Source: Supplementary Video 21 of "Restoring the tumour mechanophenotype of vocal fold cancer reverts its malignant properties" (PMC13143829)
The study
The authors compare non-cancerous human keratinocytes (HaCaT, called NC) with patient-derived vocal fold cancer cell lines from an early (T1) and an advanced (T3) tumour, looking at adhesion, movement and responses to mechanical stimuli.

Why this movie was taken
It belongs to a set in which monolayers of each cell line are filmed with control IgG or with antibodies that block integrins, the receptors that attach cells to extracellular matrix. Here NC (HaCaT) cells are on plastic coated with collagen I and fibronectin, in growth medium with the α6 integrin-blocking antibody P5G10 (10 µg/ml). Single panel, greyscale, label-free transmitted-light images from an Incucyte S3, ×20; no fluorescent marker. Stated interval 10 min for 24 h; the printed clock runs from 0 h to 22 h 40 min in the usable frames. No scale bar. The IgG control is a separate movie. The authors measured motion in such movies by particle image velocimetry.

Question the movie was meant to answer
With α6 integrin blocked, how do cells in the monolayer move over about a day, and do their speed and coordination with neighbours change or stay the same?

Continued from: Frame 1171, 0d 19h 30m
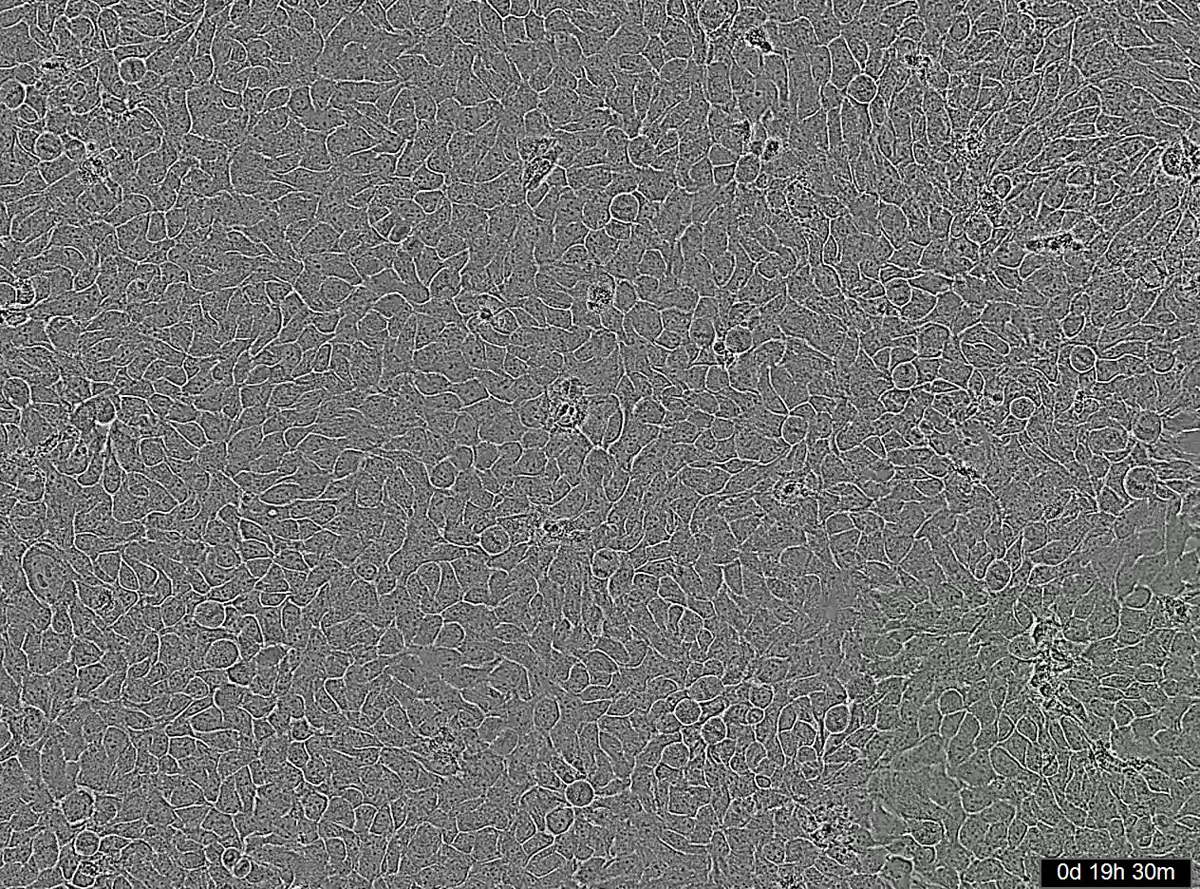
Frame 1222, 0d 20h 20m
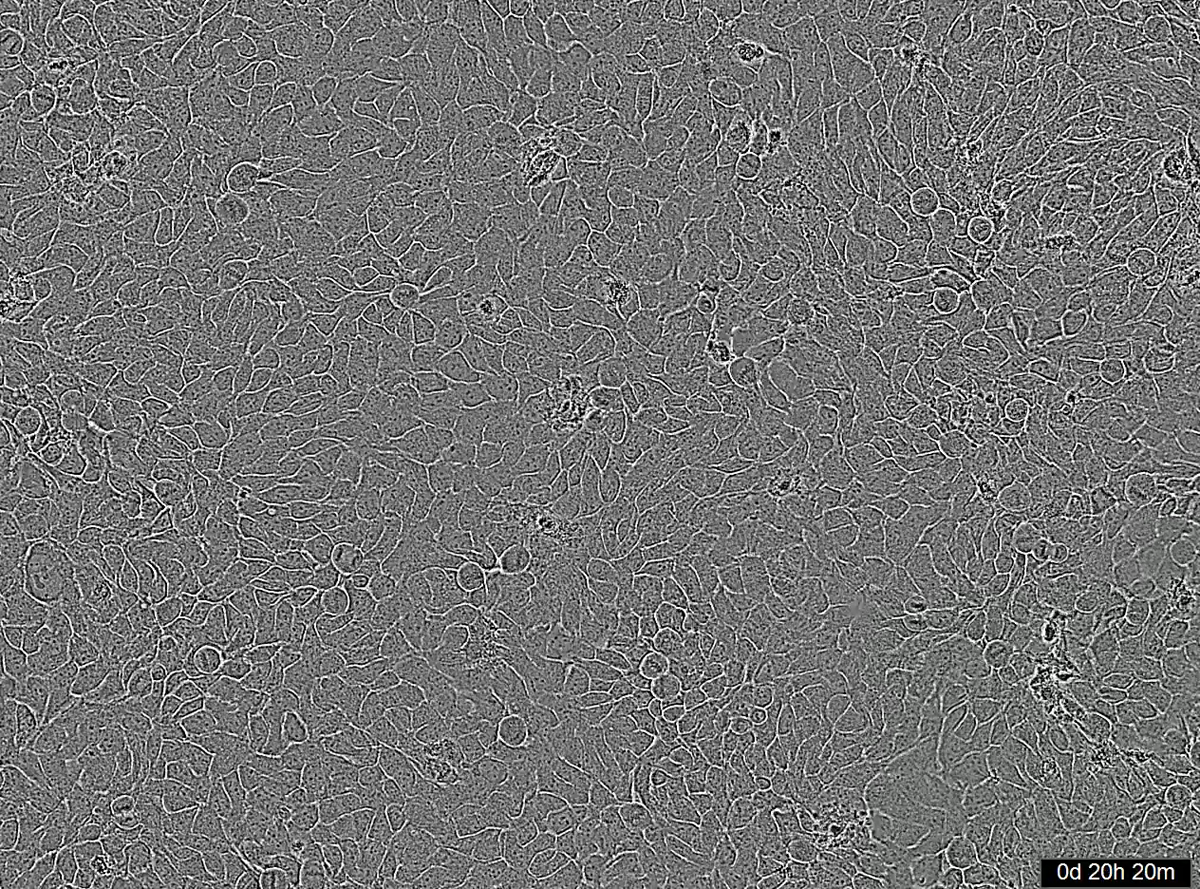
The sheet is still tensing and relaxing locally rather than flowing: most carried remains move less than half a cell width. The star near the lower edge disperses by 19h 50min, while the group far from the crowded patch keeps gathering to about 20h 10min before slackening. Beside the patch, neighbours draw toward rounded cells from 20h, opening small angular gaps that persist at 20h 20min. Other foci appear mid-sheet and farther up on the opposite side, while one in the lower half on the crowded side tightens at 20h and loosens by 20h 20min. Their scatter and overlapping timing still favour independent actomyosin pulses, although a signalling wave would be invisible here.

The large mid-sheet rounded cell flattens by 20h 10min, probably after dividing; two small dark bodies in the lower half may be new daughters. Broad, thin cells persist near the lower edge, so tension there has not fully evened out, yet junctions keep the layer joined under α6 blockade.

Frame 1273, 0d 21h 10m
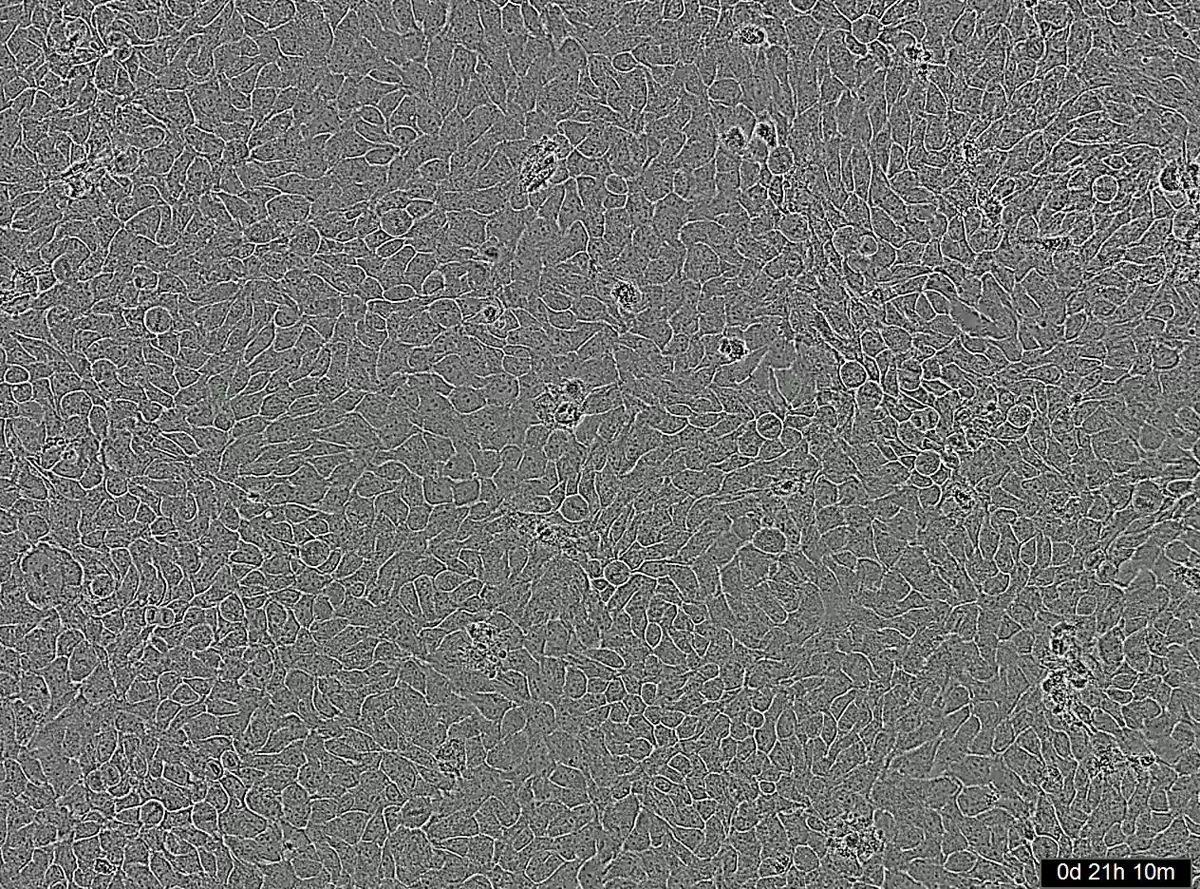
Contraction gathers beside and below the crowded patch, on its mid-sheet side, while most other regions relax. Cells beside the patch bunch tightly by 20h 40min; from 20h 50min that spot opens into a narrow gap among stretched cells, while rounded cells gather several cell widths nearer mid-sheet and still hold an elongated, strained zone at 21h 10min. Cells move toward this zone from both sides, by about a third of a cell width, so neighbours really are converging on it. The activity shifts from one group to the adjacent one, which fits contraction passing from cell to neighbour, through junctional pulling or a signalling wave; separate pulses close together could look the same.

Elsewhere the stars on the opposite side and in the lower half disperse, and the broad, thin cells near the lower edge regain clear borders. A new star forms below mid-sheet from 20h 50min. Most remains shift less than half a cell width; one below the active zone moves a little over half a width toward mid-sheet. One rounded cell there shows a possible chromosome plate. Cells thus still pull together and re-spread under α6 blockade.

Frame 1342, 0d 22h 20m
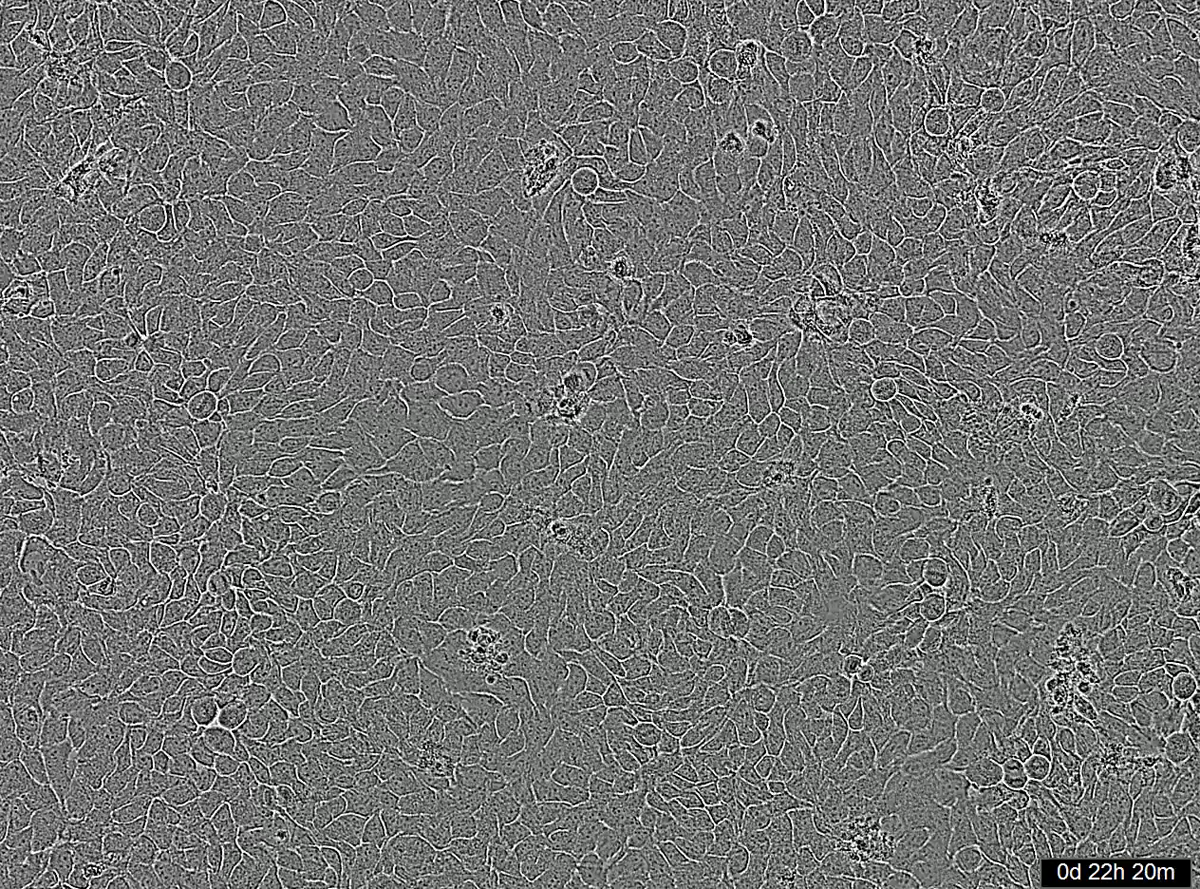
The strained zone beside the crowded patch is relaxing. Rounded cells on its mid-sheet side stay bunched until about 21h 30min, then loosen, and the narrow gap has closed. By 22h 20min most elongated cells are polygonal again. The clump below the zone, earlier pulled toward mid-sheet, comes back by about two-thirds of a cell width. The cells themselves recover less: those on the patch side move back by about a quarter of a width at most, while those inside the zone keep shifting a third of a width or so toward mid-sheet and the top. So the sheet relaxes mainly by cells changing shape and rearranging, with at most a partial elastic recoil; the clump may have slipped or been pulled by other neighbours. A ridged, granular knot persists at the zone's mid-sheet end, perhaps overlapping or dying cells.

Elsewhere, the star below mid-sheet disperses by 22h. Other foci appear at well-separated sites, including a three-sided gap among rounded cells far from the patch, so independent pulses probably continue. Near the closing gap, a cell with a probable chromosome plate has flattened away by 22h 20min. Cohesion and re-spreading persist under α6 blockade, and local speed is close to that of IgG-treated cells at the same age.

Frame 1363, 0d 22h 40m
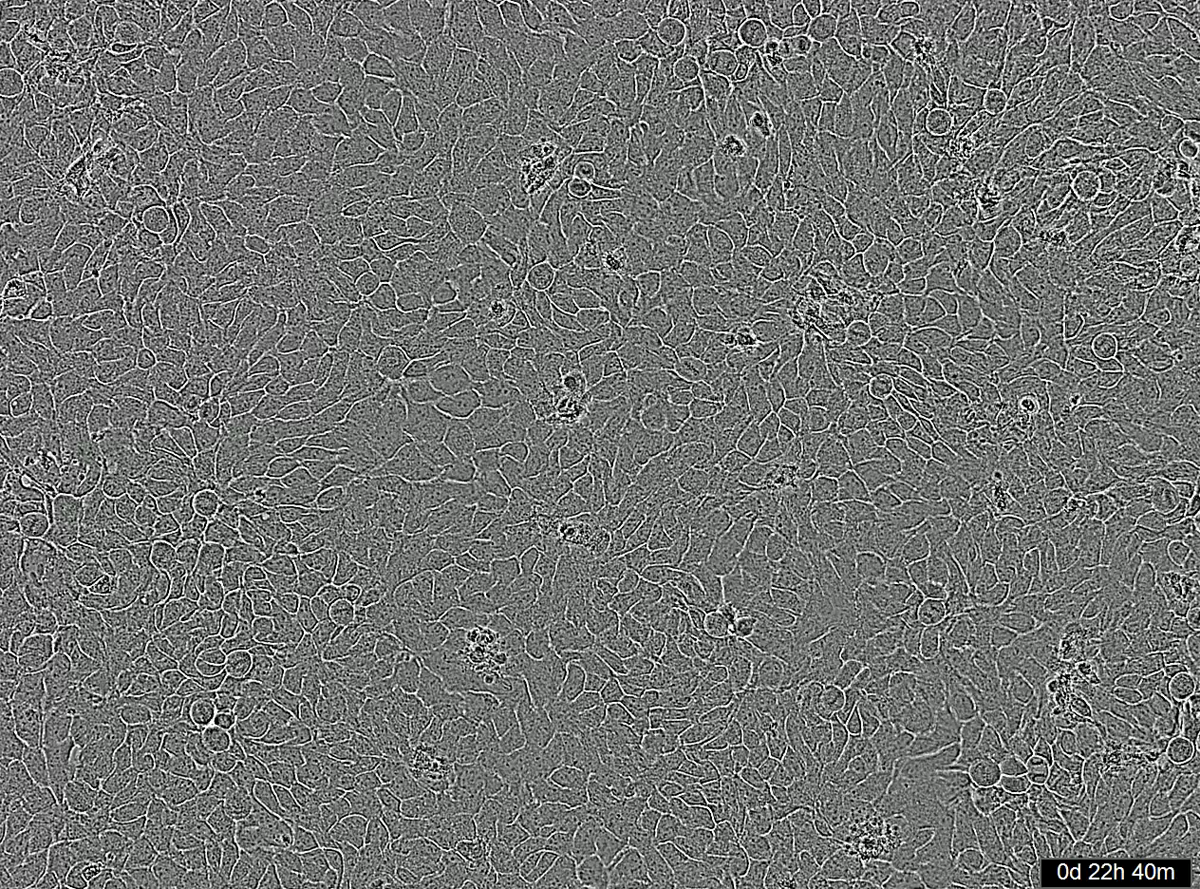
The sheet ends as it has behaved for hours: cells contract and relax around local foci with almost no net flow, and most carried remains shift by only a fraction of a cell width. The strained zone beside the crowded patch stays relaxed, although its ridged, granular knot persists. On the opposite side, one small star disperses and the three-sided gap shrinks as rounded neighbours close around it. A new star forms mid-sheet by 22h 40min, and rounded cells gather near the top. Actomyosin tension passed through junctions probably drives this turnover.

The large rounded cell beside the top clump holds its shape until 22h 30min, then becomes two small bodies, a likely division. Dark bodies appearing beside a rounded cell in the lower half could be dying cells or displaced remains.

After nearly 23 hours of α6 blockade, cells still cohere and contract, and over the movie they keep re-spreading, probably using α3β1 and other β1 integrins. α6 binding is therefore not strictly required here, if the block is effective. IgG-treated cells end at about the same local speed and with neighbours moving together over about the same distance, so this movie gives no sign that α6 blockade changed either by the end.

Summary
HaCaT cells share force through two systems: junctions pass actomyosin pulls between neighbours, and integrins turn them into traction on matrix. With α6 blocked, traction probably comes from β1 integrins on collagen and fibronectin and from α3β1, the other receptor for the laminin-332 that keratinocytes deposit [PMC3341393]. These links are known from other work; the movie shows only cell shape and movement.

The sheet is nearly continuous at 0 h and never tears. It first streams regionally, most coherently from about 4 h to 5 h 30 min, when cells in one half shift about a cell width the same way, toward the crowded corner. Flow becomes less uniform by 9 h 30 min and partly reverses by 11 h 20 min. From about 2 h 20 min to the end, neighbours repeatedly contract around rounded cells, often as stars with small gaps, then relax within tens of minutes. These foci stand out more as streaming fades. By 15 h 30 min net flow is slow, and it stays so to 22 h 40 min. Throughout, cells divide, daughters flatten back into the layer and small gaps close. Some cells probably die, and granular remains accumulate.

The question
With α6 blocked, cells first stream, then mostly pull back and forth. Net movement over an hour falls by about 60% between the first and last three hours. The distance over which neighbours move together falls from about four cell widths at 3 to 9 h to under three at the end.

Compared with the IgG movie, little differs. After a shift shared by the whole field is removed, the mean local speed over the day is the same, the slowing is the same, and late coordination is the same. α6 blockade therefore did not detectably change local speed, and the late slowing is not its effect; crowding is a likelier cause. Coordination was longer-ranged with α6 blocked from about 3 to 9 h, but this could be one chance stream. Limits: one field per treatment; the IgG field also shifts strongly as a whole for the first 9 h or so, which could be stage drift or real sheet flow, and if real, IgG cells were faster and more coordinated then. Effective blocking is assumed.

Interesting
1. Contraction foci occur from about 2 h 20 min, at well-separated sites, and similar ones appear under IgG, so α6 blockade does not create them. Inward movement followed by outward movement around several shows real pull and release. The cause is unclear: actomyosin pulses, ERK-linked waves or responses to mitosis and death. Image myosin and an ERK reporter with a nuclear marker, and inhibit ROCK or MEK.

2. In the companion HaCaT movies, α3 or β1 blockade lowers mean local speed by about 30% relative to IgG, and α3 plus α6 is about as slow as α3 alone. This suggests that α3β1, rather than α6, supports much of the movement on matrix the cells have made, even on collagen and fibronectin. I am moderately sure, because there is one field each and starting density may differ. Repeat with matched density, and measure traction forces and laminin-332 deposition.

3. Daughters often flatten within 10 to 20 minutes of division despite α6 blockade, so α6 binding seems dispensable for re-spreading here. I am fairly sure of the re-spreading, less so of which receptor serves it. Time it under IgG, α6, α3 and β1 blockade, confirming the block with a laminin-332 adhesion assay.

